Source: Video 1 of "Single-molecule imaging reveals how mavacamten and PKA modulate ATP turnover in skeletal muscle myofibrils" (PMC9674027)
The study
The authors image single fluorescent ATP molecules on isolated, relaxed rabbit psoas (skeletal muscle) myofibrils attached to a coverslip, to measure ATP use by myosin in different parts of the sarcomere. Elsewhere they test the drug mavacamten and the kinase PKA.

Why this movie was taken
It illustrates the basic assay, apparently without drug or kinase (the caption names no treatment). Cyan is Cy3-ATP (5 nM, among 5 mM unlabelled ATP, no calcium activation); a spot is one bound molecule, and its loss means release or photobleaching. Magenta is Alexa-488 antibody staining of α-actinin, marking the Z-discs, about 2 µm apart. The methods say Z-discs were imaged separately, before Cy3-ATP, so the magenta is an overlay. One merged panel, oblique-angle fluorescence, 200 ms laser exposures. The printed clock runs 00:00 to 08:14 over 495 frames, apparently min:s at 1 s per frame; most of the paper's data used 2 s intervals, so the true interval is unsure.

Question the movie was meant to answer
Where along the sarcomeres do individual ATP molecules bind, and how long does each stay?

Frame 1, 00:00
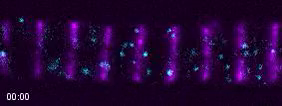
A relaxed myofibril lies across the view, its Z-discs marked by α-actinin as nine stripes that bound eight full sarcomeres. Thin actin filaments extend from each Z-disc, and unlabelled thick filaments occupy the middle of each sarcomere. Without calcium, tropomyosin keeps most myosin heads off actin, yet they still use ATP. In other work, a head binds and hydrolyses ATP quickly, then holds ADP and phosphate until slow product release. That takes tens of seconds in disordered-relaxed heads and over a hundred in super-relaxed heads, which are thought to be folded back on the thick filament and to save energy. The assay follows this cycle one nucleotide at a time: with one Cy3-ATP per million unlabelled molecules, only scattered sites are labelled.

At the clock's start, a sparse set of sites already holds Cy3-nucleotide. Many lie between Z-discs, where myosin heads are expected, but several overlap α-actinin. With Z-discs 2 µm apart and thick filaments about 1.6 µm long, myosin ends only about 0.2 µm away, so blur could place some there; other ATP-binding proteins or nonspecific sticking are alternatives. Fainter, diffuse signals may be out-of-focus or briefly bound molecules. One frame shows occupancy, not how long each nucleotide stays.

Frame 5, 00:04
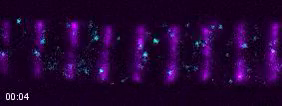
The myofibril's binding sites sort into brief and longer occupancies. Three neighbouring sites just to one side of the fifth Z-disc lose their Cy3-nucleotide within the first second, while other molecules appear for one frame only, such as one beside the sixth Z-disc at 00:02. Myosin's slow product release would rarely end so soon. On isolated myosin, fluorescent ATP also binds outside the active site and leaves within about 2-5 s (PMC7806905), so many of these visits are probably nonspecific, though bleaching could also cut a stay short.

Other sites keep signal throughout, including one flanking the fifth Z-disc and others on the sixth and eighth. That fits slow nucleotide release, but four seconds cannot separate disordered- from super-relaxed heads. Because several overlap α-actinin, non-myosin ATP-binding proteins remain possible. A site high on the sixth Z-disc vanishes at 00:03 and faintly returns, suggesting dye blinking or rebinding. High near mid-sarcomere beyond the seventh Z-disc, a molecule flickers at 00:02 and is bound at 00:04, a well-placed arrival for a myosin head. Diffuse patches in the second and third sarcomeres shift from frame to frame, as transient or mobile Cy3-ATP would.

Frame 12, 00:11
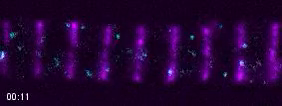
Cy3-nucleotide keeps cycling on and off the relaxed myofibril, and a small long-lived group now stands apart from many brief visitors. Sites low on the sixth Z-disc, beside the eighth and high beside the third all keep their signal to 00:11, as does the recent arrival near mid-sarcomere beyond the seventh. That last position fits myosin heads well. The third and eighth Z-disc sites lie near thick-filament ends, while the sixth overlaps α-actinin and is harder to assign to myosin.

The site flanking the fifth Z-disc dims at 00:08, is dark at 00:09-00:10 and is faintly back at the same spot by 00:11. A second molecule landing so exactly and so soon is improbable with this little Cy3-ATP, so I read the gap as dye blinking. In contrast, a strong signal low on the third Z-disc peaks only at 00:05, probably a weak or nonspecific encounter.

Bound signal over the whole myofibril is already about a quarter below its level in the opening seconds. Release alone should be balanced by new binding, so light probably bleaches molecules that had bound beforehand, though a focus change could look similar.

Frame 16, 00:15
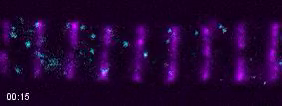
Relaxed myofibril sites continue to exchange Cy3-nucleotide, and the interrupted site beside the fifth Z-disc recovers. By 00:12 it is as bright as before its dark gap, at the same spot, and it stays so to 00:15. It has therefore probably held one blinking molecule since the clock's start. It sits about 0.4 µm beyond the Z-disc, within the thick filament's reach, so it is a good candidate for a myosin head holding nucleotide before slow product release. A true new arrival within the first sarcomere's thick-filament zone brightens from faint at 00:13 to clear at 00:15.

Older stays diverge. The site high in mid-sarcomere beyond the seventh Z-disc and those beside the third and low on the sixth persist, the last two fluctuating, while the one beside the eighth fades and is gone by 00:15 through release or bleaching. Mid-height on the second Z-disc, signal strengthens to 00:14 over α-actinin, keeping non-myosin binding possible. More molecules appear in the first four sarcomeres at 00:15, but one frame cannot separate chance arrivals from a real rise in binding.

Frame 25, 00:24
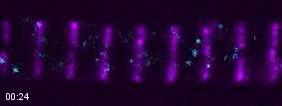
The relaxed myofibril now loses a nucleotide it had held since the clock's start. The molecule just beyond the fifth Z-disc dims sharply at 00:21, returns at 00:22 and is gone by 00:24. With its earlier dark gap at 00:09-00:10 it has stayed at least 23 s, and both gaps are probably dye blinking because signal returns to the same spot at the same brightness. Its true arrival was not seen. Such a stay is compatible with disordered- or super-relaxed myosin, and release or bleaching could have ended it.

The low sixth Z-disc site loses signal after 00:20, and the one beside the third after 00:21. Near mid-sarcomere beyond the seventh, nucleotide has been bound in every second since 00:04, making it the strongest candidate for slow myosin turnover. The extra molecules at 00:15 are mostly gone by 00:18, including the first-sarcomere arrival, so they were brief visits. At 00:24 several new molecules appear within thick-filament reach before the seventh Z-disc; their durations are unknown.

Bound signal across the myofibril has now fallen to about 60% of its opening level, steepest in the last four sarcomeres, as expected if long-held molecules are bleached faster than they are replaced.

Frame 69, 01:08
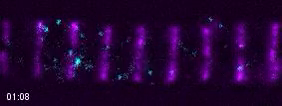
The relaxed myofibril now shows one site that has held Cy3-nucleotide for over a minute while its neighbours turn over. High near mid-sarcomere beyond the seventh Z-disc, signal is present in every second from 00:04 to 01:08 at one position. That makes unseen rebinding unlikely and suits a myosin head with slow product release, super-relaxed or a long disordered-relaxed stay. Its brightness about doubles at 00:43-00:57, so a second molecule may have overlapped it.

A fainter candidate lies about 0.8 µm before the seventh Z-disc, well within thick-filament reach. It flickers but is seen in nearly every second through this interval, fitting one weakly lit molecule better than two separate visits. Weak signal just beyond the second Z-disc persists in the same way, close enough to α-actinin for a non-myosin site.

Shorter stays are now caught whole. Beside the fourth Z-disc, nucleotide binds at 00:50 and leaves after 01:06. About 0.6 µm before the third, at the myofibril's edge, a bright molecule binds at 00:38 and is lost in one step after 00:49. The strong signal beside the third at 01:08 is new, and its stay is unknown.

Total bound signal has settled at just under half its opening level.

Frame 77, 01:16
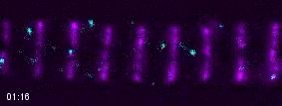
The relaxed myofibril adds another lasting stay: mid-height at the third Z-disc, Cy3-nucleotide remains in every sampled view from 01:08 to 01:16. It overlaps a gap in the α-actinin stain, where blur cannot separate a myosin head at the thick-filament end from a non-myosin site. The candidate high beyond the seventh Z-disc also holds on, though dimmer by 01:16. Its nearly continuous signal since before 00:24 still fits super-relaxed myosin best without proving it.

Elsewhere binding is brief. The strong signal beside the third Z-disc at 01:08 is largely lost one second later, so it probably marked weak binding. A molecule just beyond the fourth Z-disc is absent at 01:09, bound from 01:11 to 01:13 and gone from that spot by 01:15.

The site before the seventh Z-disc stays faint, then brightens sharply at 01:16. A second molecule binding within the blur is as plausible as one fluctuating dye, which weakens it as evidence for a single long stay.

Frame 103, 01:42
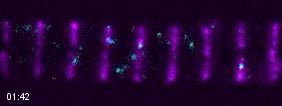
The relaxed myofibril's longest-held nucleotide is finally lost. High beyond the seventh Z-disc, Cy3-nucleotide is seen in every second until 01:35 and is absent from 01:36; signal nearer that Z-disc at 01:42 is another molecule. Followed from its arrival at 00:04, the stay spans about 92 s at a nearly fixed position about 0.85 µm beyond the Z-disc, where the thick filament carries heads. Unbroken signal makes rebinding unlikely. In skinned fibres, disordered heads release nucleotide within about 20 s and super-relaxed heads average about 4 min (PMC4968846), so this stay favours a super-relaxed head. A rare long disordered stay remains possible, and bleaching could have ended it.

Other sites keep turning over. The third Z-disc site, occupied since 01:08, drops sharply after 01:21. About 0.7 µm beyond the sixth Z-disc, a new site is occupied from 01:21 to 01:42, well placed for a myosin head in slow product release. Directly over α-actinin on the fifth, a bright molecule binds at 01:29 and is steady to 01:42, a reminder that a long stay alone does not identify myosin.

The site before the seventh Z-disc fades by about 01:33, so its 01:16 surge was brief. Signals on the fourth and eighth Z-discs at 01:42 are too recent to classify.

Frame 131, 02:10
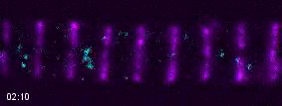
The relaxed myofibril still retains nucleotide at a few sites while most Cy3-ATP comes and goes. About 0.7 µm beyond the sixth Z-disc, the site seen since 01:21 fluctuates, strongest at 01:51-01:53, but keeps one position and is detected in nearly every second to 02:10. If one molecule, it has stayed some 49 s, plausible for slow product release by a disordered- or super-relaxed head.

The α-actinin-overlapping site on the fifth Z-disc loses its nucleotide in a single step after 01:51. It bound at 01:29 and stayed steadily bright for 23 s, so one molecule's whole visit is seen here, ended by release or bleaching, though not at a position that identifies myosin. The eighth Z-disc's 01:42 signal is gone by 01:47, and the fourth's by 01:52. Many molecules around the fourth and fifth Z-discs at 02:01 have mostly left by 02:05, suggesting brief binding.

Midway between the seventh and eighth, a weak site has been occupied since about 01:55. About 0.5 µm beyond the eighth, a myosin-accessible site is occupied from 02:05 to 02:10. At 02:10, a new cluster lies mid-way across the third sarcomere. Blur could include heads flanking the M-line's head-free zone, but several molecules, one mobile molecule or an aggregate remain possible.

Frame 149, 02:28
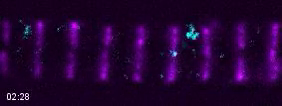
The relaxed myofibril sheds its longest-studied current occupant here. About 0.7 µm beyond the sixth Z-disc, the site seen since 01:21 brightens several times, most at 02:11, remains in place to 02:22 and is gone by 02:25. One molecule would have stayed about a minute at a fixed position, suiting slow product release by a myosin head; bleaching could have ended it, and flicker keeps rebinding possible.

The third-sarcomere cluster largely disperses by 02:13, too soon for several slowly cycling heads to have emptied together, so a transient aggregate or loosely stuck dye is likelier. A similar strong cluster appears mid-way across the sixth sarcomere at 02:28 only, absent one second earlier, so I would not count it as myosin turnover.

Better candidates persist. About 0.7 µm before the sixth Z-disc, within thick-filament reach, a site holds nucleotide from 02:19 to 02:28. Midway between the seventh and eighth, the weak site first seen at about 01:55 flickers on through 02:28. The site beyond the eighth empties by 02:13. Over α-actinin on the sixth, weak signal recurs and then strengthens at 02:27-02:28, suggesting repeated visits to a possibly non-myosin site.

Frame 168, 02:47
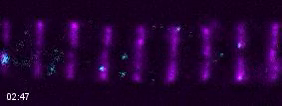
The relaxed myofibril keeps nucleotide at one weak, myosin-accessible site while most other Cy3-ATP leaves within seconds. Midway between the seventh and eighth Z-discs, lower than the earlier long-lived site, signal present since about 01:55 continues, faint but detectable at 02:31, to 02:47. If one flickering molecule, it has stayed over 50 s, and blur could place it on heads flanking the head-free zone. At 02:36-02:39 a much brighter signal appears there, offset by about 0.1 µm, so probably a second molecule bound briefly beside it.

The sixth-sarcomere cluster gives way by 02:31 to diffuse signal spreading across the sixth Z-disc, mostly gone by 02:34. That supports mobile or loosely stuck dye rather than myosin release. The site before the sixth also ends by 02:34, after some 15 s. Three strong signals at 02:38, one on the second Z-disc, one about 0.8 µm beyond it and one before the sixth, vanish by 02:41.

Over α-actinin on the eighth, a site holds nucleotide from 02:42 to 02:47. Arrivals at the fourth Z-disc and mid-way across the fourth sarcomere are too recent to classify.

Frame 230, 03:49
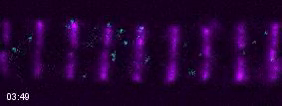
The relaxed myofibril goes on exchanging Cy3-nucleotide, and no site clearly holds it throughout this minute. The weak candidate between the seventh and eighth Z-discs is lost by 02:55; if one molecule, it had stayed about a minute. The sites on the eighth and fourth Z-discs and mid-way across the fourth sarcomere empty by 02:50, through release or bleaching.

The most persistent signal overlaps the first Z-disc. It is strong from 02:47 to 03:13, falters from 03:14, is absent at 03:28, back in single seconds at 03:31 and 03:39 and gone by 03:46. Such recurrence with so little Cy3-ATP suggests a favoured, possibly non-myosin site or blinking stuck dye, more than one slow myosin cycle.

The better-placed myosin candidate lies about 0.7 µm before the third Z-disc. Nucleotide is there in every second from 03:00 to 03:19 and lost in one step, a 20 s stay suited to slow product release. A similar 20 s stay, 03:10 to 03:30, lies high on the sixth Z-disc over α-actinin. By contrast, signals before the second at 03:28 and 03:49 last only about two seconds each, so they are separate brief visits. Labelled sites are sparse at 03:18 and numerous by 03:49, probably chance fluctuation in binding.

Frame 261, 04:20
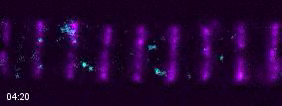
The relaxed myofibril now shows lasting stays within reach of myosin, though a favoured non-myosin site is becoming clearer. Just beyond the fifth Z-disc by about 0.6 µm, Cy3-nucleotide binds at 03:58 and is lost in one step after 04:12, a 15 s visit seen whole. Low in the first sarcomere's thick-filament zone, weaker signal arrives at about 03:58 and is present in virtually every second to 04:20 at one fixed position, the best candidate here for slow product release. Midway between the seventh and eighth Z-discs, signal recurs from 03:54 to 04:20 with gaps of several seconds. It lies about 0.2 µm to one side of the site occupied until 02:54, so I read it as different heads, either blinking or revisited.

High on the third Z-disc, nucleotide signal is present from 03:48 onward and spreads into the second sarcomere at 04:20. A single myosin cycle would not spread, so several molecules or loosely stuck dye over α-actinin is likelier.

Numerous arrivals at 03:59 have mostly left by 04:04. The paired signals low in the third sarcomere at 04:20 are too recent to classify.

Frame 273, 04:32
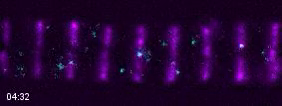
The relaxed myofibril sheds the dye gathered high on the third Z-disc in stages: the signal contracts from 04:22, is weak by 04:26-04:28 and gone by 04:30. Gradual loss fits several molecules detaching or bleaching over α-actinin, supporting loosely stuck dye over one myosin cycle.

Low in the first sarcomere, about 0.7 µm beyond the Z-disc, Cy3-nucleotide recurs through 04:32. If one molecule, it has stayed some 33 s, plausible for slow product release, but it swells at 04:28, so extra molecules or rebinding may contribute. Two sites near mid-sarcomere beyond the fifth Z-disc last from 04:20 to 04:26, one flickering, and both empty by 04:28; blur could include heads beside the head-free zone. The candidate midway beyond the seventh is lost by 04:22.

The third-sarcomere pair also leaves by 04:22, yet signal reappears close by only at 04:28, suggesting brief repeat visits. Recurring signal before the third Z-disc and new arrivals on the fifth and eighth remain unclassified.

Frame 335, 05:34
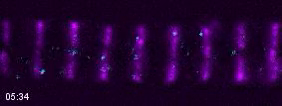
The relaxed myofibril now offers its best candidate yet for slow myosin turnover. Low in the first sarcomere, about 0.7 µm beyond the Z-disc, the weak Cy3-nucleotide signal that arrived at about 03:58 is still present in virtually every second to 05:34. Its position has not moved by more than a few hundredths of a micrometre, so the larger signal there at 04:28-04:32 was probably a neighbour beside it. At some 97 s it suits super-relaxed myosin, with an exceptionally long disordered-relaxed stay less likely, and near-unbroken signal makes rebinding improbable.

Shorter stays are seen whole. About 0.7 µm before the fifth Z-disc, a bright molecule binds at 04:36 and leaves after 04:48. Low in the second sarcomere, nucleotide is held from about 04:34 to 05:05, some 30 s. Near mid-sarcomere beyond the fifth, another lasts from 05:12 to 05:28, appearing and vanishing within a second. Release or bleaching could end each. High on the eighth, a stay of nearly 30 s (04:45 to about 05:12) lies directly over α-actinin.

The fourth Z-disc site is occupied at 05:01-05:05, 05:13 and 05:26-05:34 with dark gaps between, resembling blinking or revisits over α-actinin. The 04:32 arrivals on the fifth and eighth are gone by 04:42. Many clear signals at 05:34 lie on or beside Z-discs, but their stays are unknown.

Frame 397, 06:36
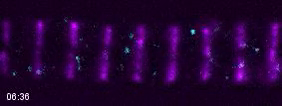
The relaxed myofibril completes its longest stay. Low in the first sarcomere, Cy3-nucleotide remains in virtually every second to 06:02 and is gone by 06:03. From arrival at about 03:58 that is some 124 s at a fixed position, long past a typical disordered-relaxed turnover, so a super-relaxed head is the better reading if one molecule was there. Bleaching may have cut it short; rebinding would have to hit the same spot repeatedly without a visible gap. After eight dark seconds, a brighter occupant arrives at 06:11 about 0.25 µm away, nearer the Z-disc and farther from the myofibril's edge, and is still bound at 06:36. It is a new molecule, also within thick-filament reach.

Low near mid-sarcomere beyond the fifth Z-disc, a faint site recurs from 05:44 to 06:36 with gaps, so it could be one weak molecule or repeat visits. Higher in that sarcomere, about 0.8 µm before the sixth, one site holds nucleotide in every second from 05:45 to 06:24, a 40 s stay. Other molecules join it at 05:55, so the cluster there was partly brief visitors.

Low on the eighth Z-disc, signal appears at 05:55, 06:15 and 06:36 but not steadily between, resembling revisits or blinking over α-actinin. Most Z-disc signals from 05:34 are gone by 05:44. The strong molecule before the seventh at 06:36 has been bound since 06:30.

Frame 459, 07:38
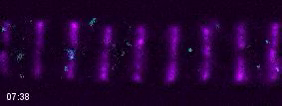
The relaxed myofibril sheds two nucleotides held well within myosin's reach. Low in the first sarcomere, about 0.5 µm beyond the Z-disc, Cy3-nucleotide stays in every second through 07:01 and is gone at 07:02. Counted from its arrival at 06:11, that is 51 s in one unbroken stay, compatible with a super-relaxed or long disordered-relaxed head. Low near mid-sarcomere beyond the fifth, the faint site seen since 05:44 is last clear at 06:59. At 07:07, signal lies about 0.4 µm higher in the sarcomere, so probably a different molecule has bound there. A stay exceeding 70 s would suit super-relaxed myosin, but its dark gaps leave repeat visits possible. About 0.5 µm before the fifth, a shorter visit is seen whole, from 06:55 to 07:09.

Z-disc regions turn over differently: arrivals on the fourth and sixth at 07:17 are gone within about two seconds, while one on the fifth lasts until 07:28 and empties by 07:38. Signals beside the third (06:46, 07:28) and low on the eighth (06:36, 07:28) return after gaps, favouring revisits to possibly non-myosin sites. The third-Z-disc cluster at 07:38 is too recent to classify.

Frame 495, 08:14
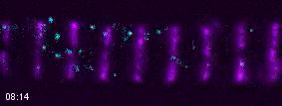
The relaxed myofibril still has nucleotide bound when the recording stops, so its last stays have no known end. About 0.6 µm beyond the fourth Z-disc, low in thick-filament reach, Cy3-nucleotide is present from 08:01 to 08:14, at least 14 s, consistent with a myosin head before product release. A longer, brighter stay, from 07:47 to 08:14, lies about 0.6 µm beyond the second Z-disc. Myosin could reach it along the sarcomere, but it sits at the myofibril's extreme edge, so dye stuck nearby is also possible.

High before the fifth Z-disc, a diffuse patch at 07:50 gives way to two neighbouring sites, one bright from 07:56 to 08:06 and another from 08:03 onward, so several molecules are involved. The third Z-disc cluster fades by 07:45-07:47, and weaker signal returns there soon after and strengthens at 08:07-08:08, supporting a favoured, possibly non-myosin site. Low on the eighth, signal is nearly continuous from 07:52 to 08:14, so over α-actinin too nucleotide or stuck dye can stay some 20 s.

Two strong third-sarcomere arrivals at 08:02 are gone by 08:08, so they were brief. The second sarcomere's crowd at 08:14 is too recent to classify.

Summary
In a relaxed myofibril, tropomyosin keeps most myosin heads off actin, yet the heads still turn over ATP. In skinned skeletal fibres, disordered heads release nucleotide within about 20 s and super-relaxed heads after about 4 min (PMC4968846). With one Cy3-ATP per million unlabelled molecules, only scattered visits are visible. Bound signal is highest at 00:00, falls to about 60% by 00:24 and just under half by 01:00, then fluctuates without a lasting trend to 08:14. Light bleaching molecules bound beforehand probably explains the fall. Most molecules left within seconds, as with the 00:15 arrivals gone by 00:18. A few stayed within thick-filament reach, at fixed positions and with almost no dark seconds: high beyond the seventh Z-disc for about 92 s (00:04 to 01:35), and low in the first sarcomere for about 124 s (03:58 to 06:02) and then, at a neighbouring spot, 51 s (06:11 to 07:01). The two longest best suit super-relaxed heads, though stuck dye could mimic them and bleaching shorten them. Z-disc sites were also occupied and revisited, and clusters formed and dispersed.

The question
Partly. Cy3-nucleotide binds all along the sarcomere. Visits are as dense within 0.2 µm of a Z-disc, where thick filaments do not reach, as near mid-sarcomere, and about a third sparser 0.4-0.6 µm from it. Blur, the separately recorded Z-disc image and nonspecific binding therefore limit assignment to myosin. Roughly three quarters of visits last two seconds or less, about 4% reach 10 s and fewer than 1% reach 20 s, but crowding and flicker make these fractions rough. The shortest visits resemble the nonspecific ATP binding (1.4 s) reported in cardiac myofibrils, beside 12 s disordered and 284 s super-relaxed stays (PMC12232901). Clear whole visits include 01:29 to 01:51 (over α-actinin on the fifth Z-disc), 03:00 to 03:19 and 05:12 to 05:28. The site beside the fifth Z-disc at 00:00 blinks off at 00:09 and returns, so its stay is at least 23 s. Bleaching was not separated from release. If the true interval is not 1 s, every duration rescales.

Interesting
1. Some Z-disc sites seem favoured: the first (02:47-03:39), third (07:38-08:14) and eighth recur after gaps. Non-myosin ATP-binding proteins, nearby thick-filament ends, blinking or sticky antibody-stained material could explain this. Moderately sure of recurrence, unsure of cause. Test by extracting myosin, omitting the antibody, and adding a Cy3 control that cannot bind as ATP.

2. Clusters disperse quickly or in stages: mid-third sarcomere (02:10-02:13), sixth (02:28-02:34), high on the third Z-disc (lost 04:22-04:30). Loosely stuck or aggregated dye is likelier than heads releasing together. Fairly sure these are not single myosin cycles. The strip of coverslip along one side of the myofibril shows no such spots, so the dye prefers the myofibril. Test with filtered or centrifuged Cy3-ATP and brightness steps.

3. Short and long stays occur in the same thick-filament zone, perhaps because heads in different states lie close together, though chance, bleaching or nonspecific binding could suffice. Low confidence. Test by localising sites precisely at several laser powers and comparing lifetimes with a random-mixing model.

4. The early halving of bound signal is clear, its cause less so: bleaching of molecules bound before illumination, or settling focus. Test by pausing the light for several minutes and seeing whether occupancy recovers.

